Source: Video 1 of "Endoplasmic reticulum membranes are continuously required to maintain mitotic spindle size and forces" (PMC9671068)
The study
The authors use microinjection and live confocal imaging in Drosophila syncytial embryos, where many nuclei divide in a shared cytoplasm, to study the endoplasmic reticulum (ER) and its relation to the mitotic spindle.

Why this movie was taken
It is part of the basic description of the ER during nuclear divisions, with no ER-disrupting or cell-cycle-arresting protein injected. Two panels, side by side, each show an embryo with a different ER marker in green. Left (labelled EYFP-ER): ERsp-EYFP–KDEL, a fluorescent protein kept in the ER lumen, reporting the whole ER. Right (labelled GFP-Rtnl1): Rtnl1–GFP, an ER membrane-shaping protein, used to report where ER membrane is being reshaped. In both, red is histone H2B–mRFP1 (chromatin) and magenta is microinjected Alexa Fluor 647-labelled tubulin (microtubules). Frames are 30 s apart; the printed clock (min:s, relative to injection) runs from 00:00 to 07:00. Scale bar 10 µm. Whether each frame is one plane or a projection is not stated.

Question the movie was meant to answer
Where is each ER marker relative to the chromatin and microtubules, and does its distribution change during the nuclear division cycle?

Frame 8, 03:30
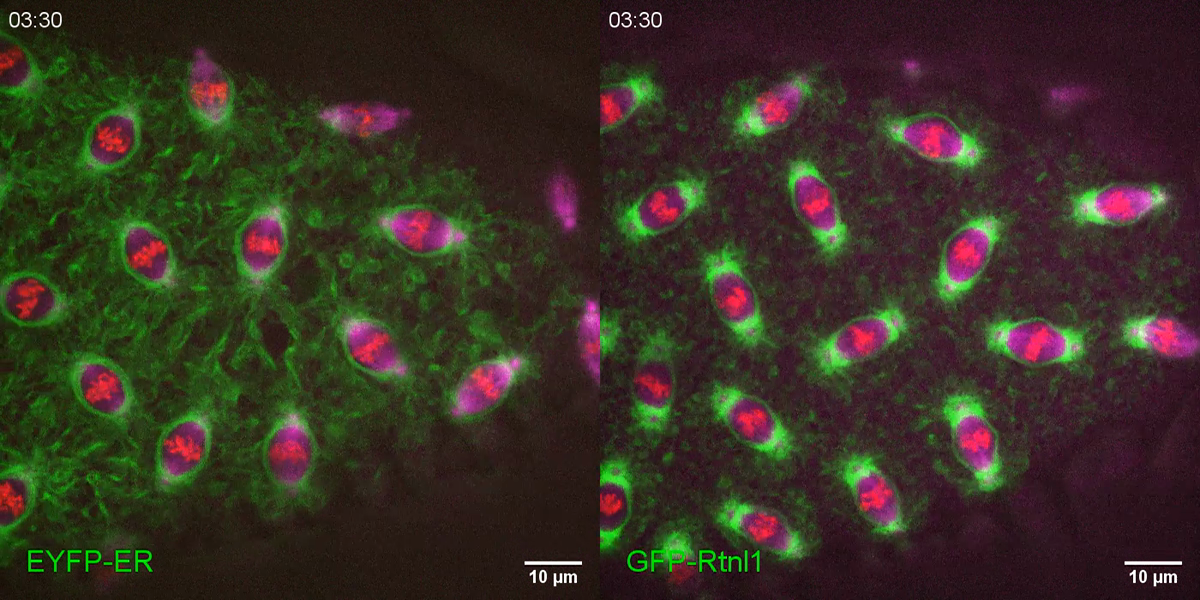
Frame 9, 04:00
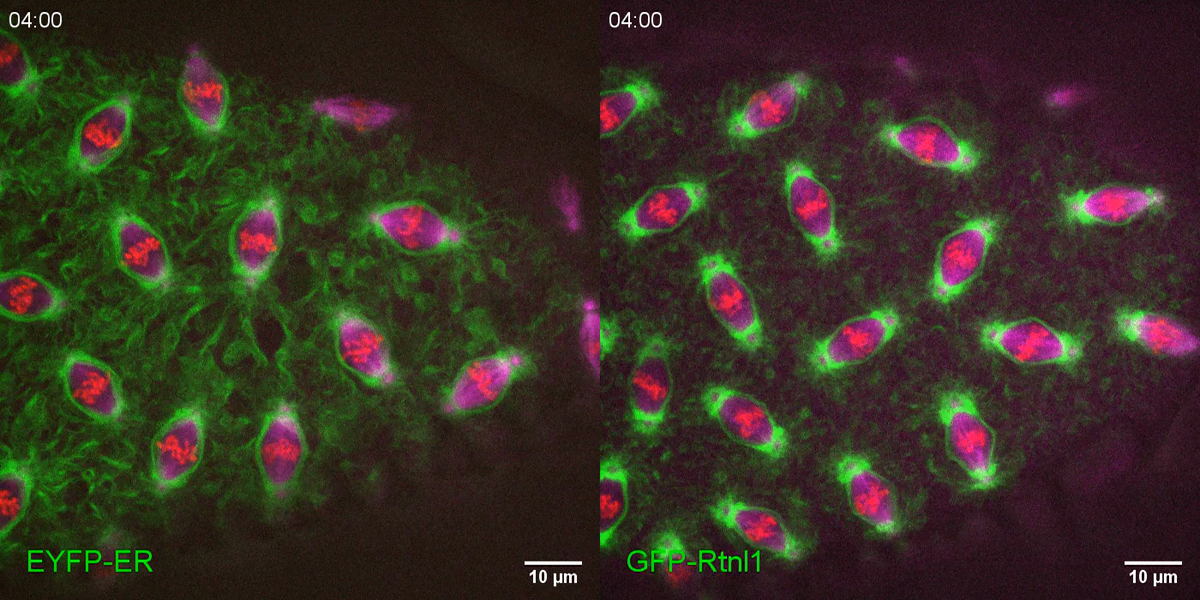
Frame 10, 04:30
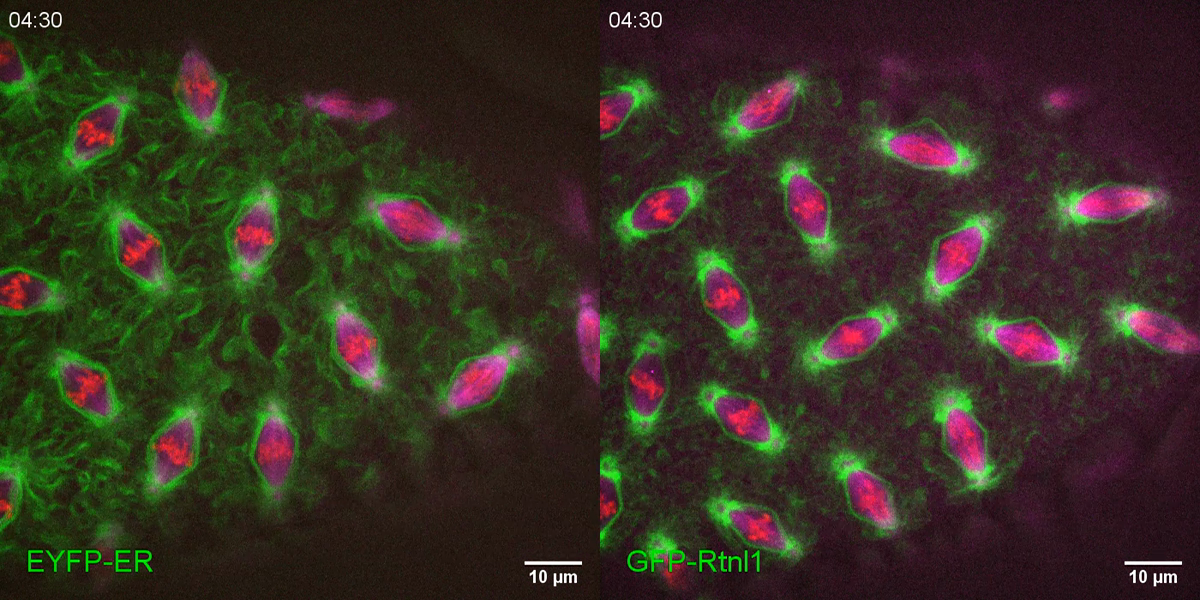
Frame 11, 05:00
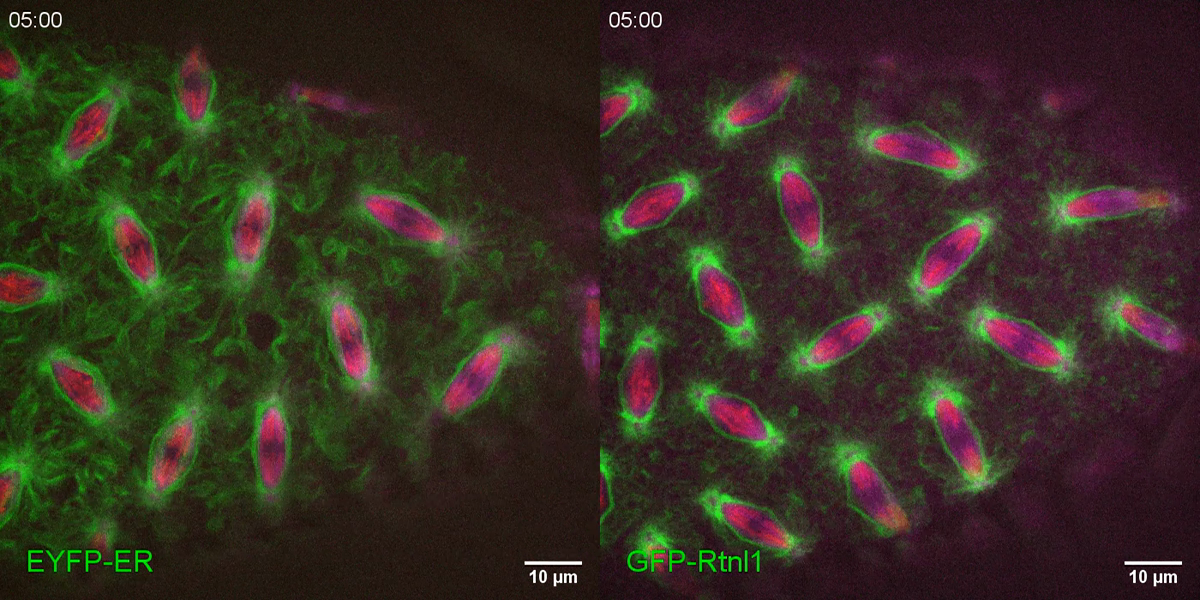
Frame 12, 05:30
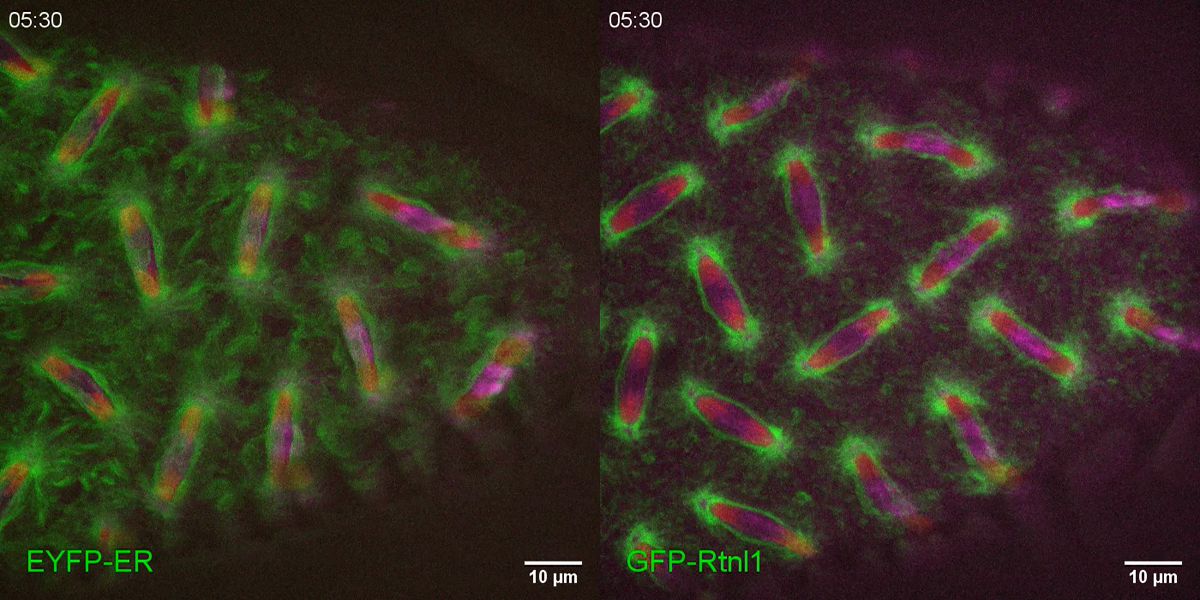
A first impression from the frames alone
Spindle envelope becomes faceted, with an equatorial corner and a tubulin-poor gap that collapses as chromosomes separate. Seen in frames: around 04:00-04:30 the membrane rim has straight sides meeting at a corner beside the chromosome band, while spindle tubulin occupies a narrower body and leaves a gap on one or both sides. By 05:00 the corners soften and the envelope slims as chromatin leaves the equator. Both markers show it. Inference: where tubulin is separated from the rim, spindle microtubules are unlikely to be directly holding the corner out. Chromosome arms, a non-microtubule matrix, fluid volume, or envelope area not yet taken up could do so. The timing raises the possibility that chromosomes, or something associated with them, set the envelope's width.

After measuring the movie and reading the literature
Membrane around the spindle narrows as chromosomes part
In fly embryos the membrane sleeve around each spindle is angular beside the metaphase chromosomes with a thin tubulin-poor gap, and in one arrested embryo its interior narrowed in all 10 nuclei measured at about the time their sister chromosomes were cut apart; why it narrows was not tested.

What could not be tested comes first. No movie opened removes microtubules, and the one in which cohesin is cut has no tubulin label. The cause of the envelope's shape is therefore inference. Counts come from one Rtnl1 embryo, one EYFP embryo and one embryo each in the other movies.

In the fly syncytial embryo the spindle works inside an ER-lined compartment. The reader's three observations are there. Corners are visible in both embryos, but exceed a noise null only in Rtnl1 at 04:30 (16 of 18 sides). The gap grew from 03:30 to 04:30 in 9 of 9 Rtnl1 spindles, from 1.1 to 1.8 um summed over both sides, largely because tubulin thins while the rim holds. Part of that width is a measurement offset. Only 6 of 18 sides have a wide gap, and it holds 10-14% of core tubulin: poor, not empty, so sparse microtubules may still reach the corner.

The waist then narrows. At 05:00 all 6 Rtnl1 spindles with parted chromatin had narrowed by about 0.8 um or more; 3 of 3 barely parted ones by 0.5 um or less. In Video 9, under UbcH10-C114S arrest with TEV-cut cohesin, 10 of 10 nuclei narrowed (7.3 to 5.5 um), on a schedule following each nucleus's separation (rho 0.83), and ER moved into the equator after chromatin left. Without cleavage, median width held for nine minutes in 8 nuclei (Video 5). So APC/C-driven exit appears unnecessary for the narrowing.

Several results cut against chromosomes propping the waist. EYFP rims had already narrowed from 9.2 to 8.1 um before chromatin parted. In Video 9, 3 of 10 nuclei reached half-narrowing slightly before the separation threshold, one unseparated nucleus had narrowed by 20%, and a split by separation at 01:30 gave p=0.06. Bulk chromatin spans only 4.5 of 7.7 um. Area stays nearly constant as the compartment lengthens, which is what elongation alone would give. Width leading length in 10 of 10 nuclei favours the plate, but weakly at 30 s sampling. Older ER layers stay behind, so narrowing is partly ER moving inward.

The source paper plots area and perimeter and stresses a match with the spindle; I found no width, corner, gap or ER response to TEV, though Fig 5B shows the last. Fig S7 was not opened. Chromosome crowding is already reported to set spindle width, and angular, detached ER coats are reported after ReepB loss. What is left is a new case: ER narrowing after cohesin cleavage alone. The decisive test is fast 3D imaging of ER and tubulin during cohesin cleavage, with and without acute microtubule removal.

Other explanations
(a) Spindle elongation at nearly constant midplane area, chromosomes acting only by releasing the spindle (about 45%). For: V9 area 52 to 57 um2; Rtnl1 area 69.4 to 68.7 um2 from 04:30 to 05:00 while length rises 12.3 to 13.6 um; EYFP narrowing before anaphase (17). Against: V9 width half-time preceded length half-time in 10 of 10 nuclei (mean 14 s v 37 s after separation), but with different thresholds and 30 s frames this is weak.
(b) APC/C-driven exit as a necessary trigger (about 5%): V9 narrows under the arrest; local cyclin loss not measured.
(c) Dim microtubules reaching the corner: not excluded (about 30% as a contributor); mid-gap tubulin is 10-14% of core. This weakens the first reader's inference that microtubules are not holding the corner.
(d) Tilted or off-centre slices make one-sided gaps: likely contributes to asymmetry; would not explain 9 of 9 gap increases alone.
(e) Surplus membrane or fluid volume: compatible with both. Folds and bags remain beside the lumen in V9, so narrowing there is partly ER moving inward within older layers.

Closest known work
Nearest opened: PMC13661270 (passages): chromosome crowding sets metaphase plate and spindle width; width persists 7 min after acute nocodazole. Same: chromosomes as width-setter. What is left as new: an ER envelope in fly embryos, and its narrowing in 10 of 10 nuclei when cohesin alone is cut.
PMC13405190 (passages): same embryo; ReepB loss gives angular, splayed ER coats and spindles losing contact with the ER. Same: corners and gap. Differs: reported as a defect, whereas here they occur in unperturbed metaphase.
PMC9671068 (source, passages): area and perimeter only.
PMC3080273 (passage): embryo anaphase B spindles; nothing on the envelope in the passage returned.
Abstract only, not opened: PMC12495482 (ER forced into worm meiotic spindle widens it); PMC1993828 (yeast nuclear shape under an elongating spindle); PMC3584997 (cohesion restrains spindle elongation); the last two support rival (a).

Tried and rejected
Power-law corner exponent: failed its own null and was dropped; replaced by hinge v parabola (38), which separates from the null only for Rtnl1 at 04:30. Radial contours fail on EYFP at 05:00-05:30 and on V10 after exit; not used. V9 and V5 contours mask chromatin as lumen, so plate arms roughen them. Mann-Whitney in V9 at 01:30 was not significant (p=0.06). Not run: gap in V6, cytATL panels, any microtubule removal (no such movie).

